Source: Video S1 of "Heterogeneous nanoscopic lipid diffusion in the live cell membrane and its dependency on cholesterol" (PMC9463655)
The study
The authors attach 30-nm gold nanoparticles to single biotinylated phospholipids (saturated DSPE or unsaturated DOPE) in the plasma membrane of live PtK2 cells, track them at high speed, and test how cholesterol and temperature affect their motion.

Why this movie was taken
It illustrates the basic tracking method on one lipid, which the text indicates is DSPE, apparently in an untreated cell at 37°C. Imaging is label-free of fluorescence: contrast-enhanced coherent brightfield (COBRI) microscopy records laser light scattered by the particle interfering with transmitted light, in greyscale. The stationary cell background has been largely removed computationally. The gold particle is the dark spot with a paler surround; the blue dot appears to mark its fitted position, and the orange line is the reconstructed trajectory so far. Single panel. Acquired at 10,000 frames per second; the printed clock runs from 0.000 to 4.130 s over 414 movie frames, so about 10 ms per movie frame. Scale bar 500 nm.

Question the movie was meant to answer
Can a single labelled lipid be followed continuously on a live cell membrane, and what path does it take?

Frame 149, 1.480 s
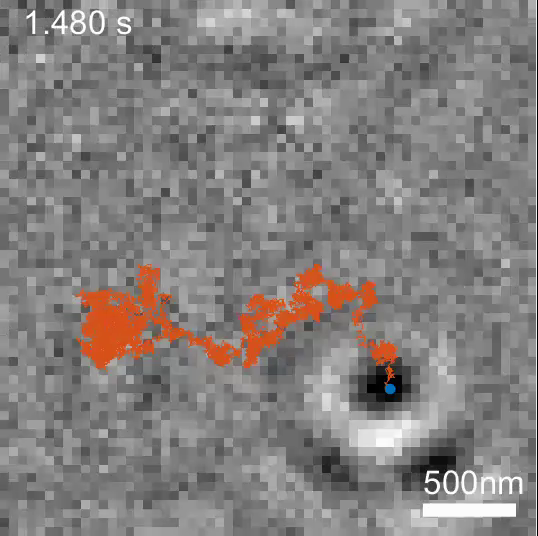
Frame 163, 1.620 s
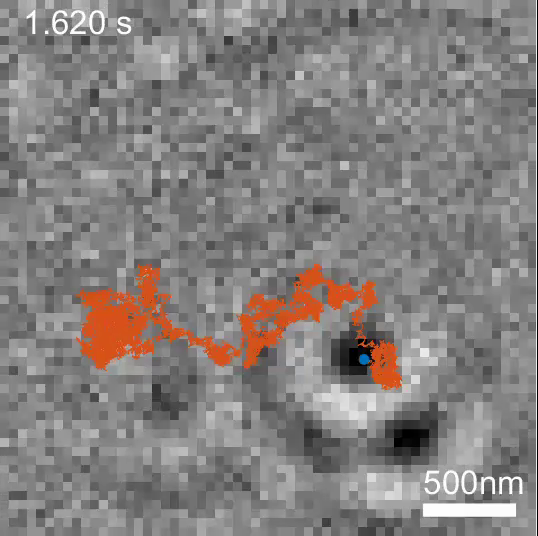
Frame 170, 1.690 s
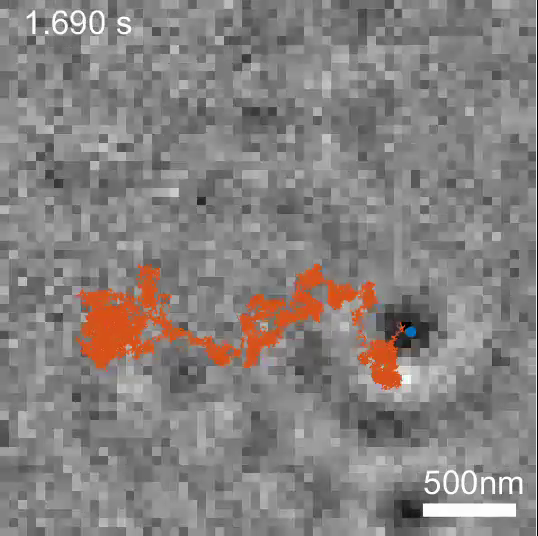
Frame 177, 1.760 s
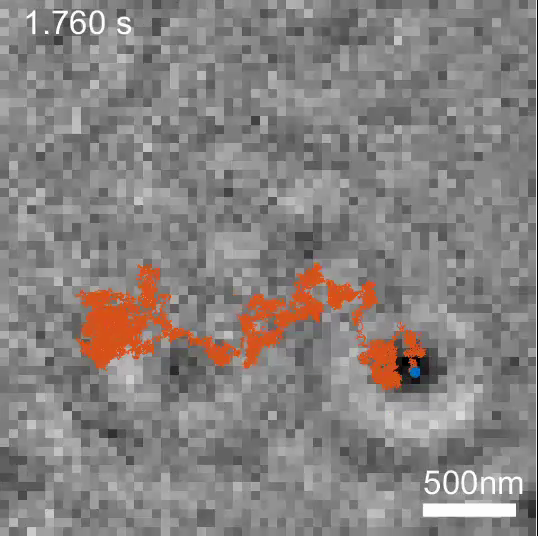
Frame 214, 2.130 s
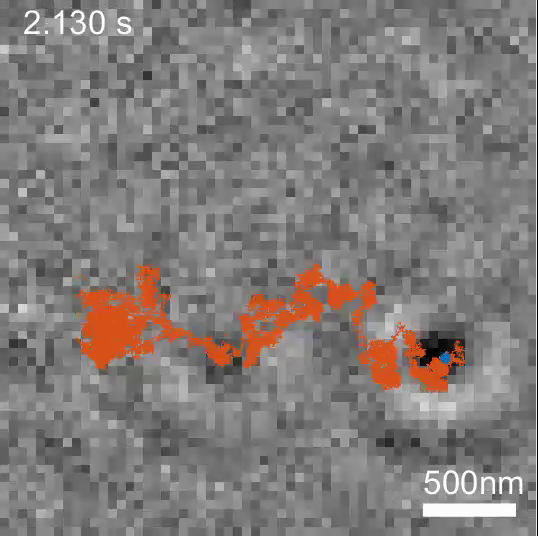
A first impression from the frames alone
The lipid almost stops for about 0.18 s, then recovers. Seen: from about 1.74 to 1.92 s the fitted position stays within roughly 100 nm while the gold stays clearly visible, and wandering then resumes. The earlier notes put mobility at about 0.02 µm²/s in this spell, against about 0.14 over the movie. One constant mobility rarely gives so long a slow spell. Inference: reversible binding to an immobile or cortex-anchored protein, a second lipid briefly crosslinked by the gold, or contact of the gold with the glycocalyx. The sharp recovery suggests a reversible event, not lasting damage to the label.

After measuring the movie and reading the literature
A membrane lipid briefly stalls, then resumes
In one movie, one gold-tagged lipid in a live cell membrane really did slow to a creep for 0.18 s before wandering on, but why is untested, and rare brief trapping of lipids is already reported in this paper and elsewhere.

A saturated lipid carrying a 30-nm gold bead wanders over the membrane of a PtK2 cell. Between about 1.74 and 1.92 s, the first reader said, it almost stops. It does. This is one event in one lipid, and the decisive test, mobility at 0.1 ms from the full-rate track, could not be run because the coordinates were not provided.

Seen: over 414 frames the lipid's 10-ms mobility in this spell is 0.0195 µm²/s against 0.147 elsewhere, the slowest such window by threefold. A scan told nothing about the location picks frames 175-192, scoring above all 2,000 constant-mobility simulations. The gold, located independently of the marker, is just as slow and the noise around it keeps changing; its contrast is ordinary. The lipid is not frozen: its positions form a narrow ribbon that creeps about 80 nm. Late in the spell the jitter, about 8 nm, approaches localisation error.

Untested: the cause. Hopping between cytoskeletal compartments did not produce such a spell in 0 of 400 dual-mobility runs or 0 of 600 slow-mobility runs. Against trapping, a membrane whose mobility varies broadly and smoothly, matched to this track's step statistics, gives one in 0.08-6.7% of movies, so across the paper's roughly 250 DSPE tracks a few would be expected without any binding. I still favour brief trapping or binding, at about 0.65, as an inference. A membrane pit, an anchored protein, a second lipid held by the gold and contact with the surface coat cannot be told apart; unchanged contrast gives no support to a pit, and monovalent labelling weakens crosslinking. The only other movie shows no such spell, but it is the unsaturated lipid and not a replicate.

The source paper covers the phenomenon. Beside this very trajectory it says rare transient trapping fills under 1% of observation time and may reflect local three-dimensional structures. Figure 1d plots the track with the stall unmarked; Figures 2-4 and supplementary Figures S5, S8 and S10 give pooled statistics, example tracks and simulations without stall analysis. Elsewhere, phospholipids are said to be immobile for under 5% of the time; here it is 4.4% of one track. Average confinement of this lipid on this cell type is 8-10 ms, so 0.18 s is long, but not unexpected as a rare event.

What is left as new is only the timing and size of one unmarked event. The useful next step is change-point analysis of the deposited 10,000-frame-per-second coordinates.

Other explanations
1. Extreme of continuous mobility heterogeneity, about 0.27. For: the paper shows Dtrans varies widely with 69 ms correlation for DSPE; kurtosis-matched log-normal models give p 0.0008-0.067 (0.0015-0.093 unmatched at log-variance 0.27-0.4), and larger variances up to 0.41, though those exceed this track's kurtosis. Among about 250 DSPE tracks a few such spells would be expected. Against: at the paper's 69 ms, p is only 0.0008-0.014.
2. Ordinary compartment confinement with normal short-lag mobility, about 0.05. Against: hop simulations fail and late jitter is about 8 nm. One very tight single-mobility setting reached the observed positional spread in 0.3% of runs. Full-rate track needed to close it.
3. Tracking, background or display artefact, under 0.03. Against: independent gold centroid and live noise, steady contrast; the 2-s median background is long compared with 0.18 s.
Not separable within trapping: membrane pit or other 3D structure (authors' suggestion); anchored protein or pinned cluster; second lipid crosslinked by the gold (less favoured because labelling was designed monovalent); glycocalyx contact.

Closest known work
Nearest: PMC9463655 (source, opened): same cell, lipid and data set; reports rare transient trapping in general. Left as new: only the timing and size of this one unmarked event.
PMC5691105 (passages opened): 'temporary arrest of lateral diffusion'; says phospholipids and gangliosides show transient immobile periods at under 5% of the time, and reviews PtK2 trapping of phosphatidylethanolamine (<4 ms) and sphingomyelin (~15 ms) and gold-crosslinked CD59 STALL (~50 nm, 0.57 s). Same kind of event; its own data are PrP and Thy1 by fluorescence in other cells.
PMC12597221 (passages opened): same DSPE-PEG-biotin lipid on PtK2 cells with 20 and 40 nm gold; average confinement 8-10 ms in 100-110 nm compartments, 13-14% of tracks confined. The average is about 20 times shorter; no single stall is described in the passages read.
PMC5964363 (passages opened): gold tags slow lipids on supported bilayers, possibly by crosslinking, but diffusion stays free; bears only on the label rival.
PMC13329991 (not opened, search listing only): multi-anchor DNA-origami probes immobilise.

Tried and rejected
Fresh trail area as a full-rate mobility measure: mean 30 new pixels per frame in the spell against 64 overall, but the lowest-area windows were frames 244-253, because the trail overlaps itself and the marker hides it; it speaks neither way. Short-lag mobility cannot be recovered from the movie; coordinates were not among the provided files. The first single-mobility hop test compared absolute D with faster simulated particles; rerun as a ratio. First pass on Video S2 gave NaN windows, so its ratio and p value were discarded and rerun. Repeated frames and contrast loss rejected. Searches on transient confinement zones and crosslinked GPI-anchored proteins gave no closer open lipid case.

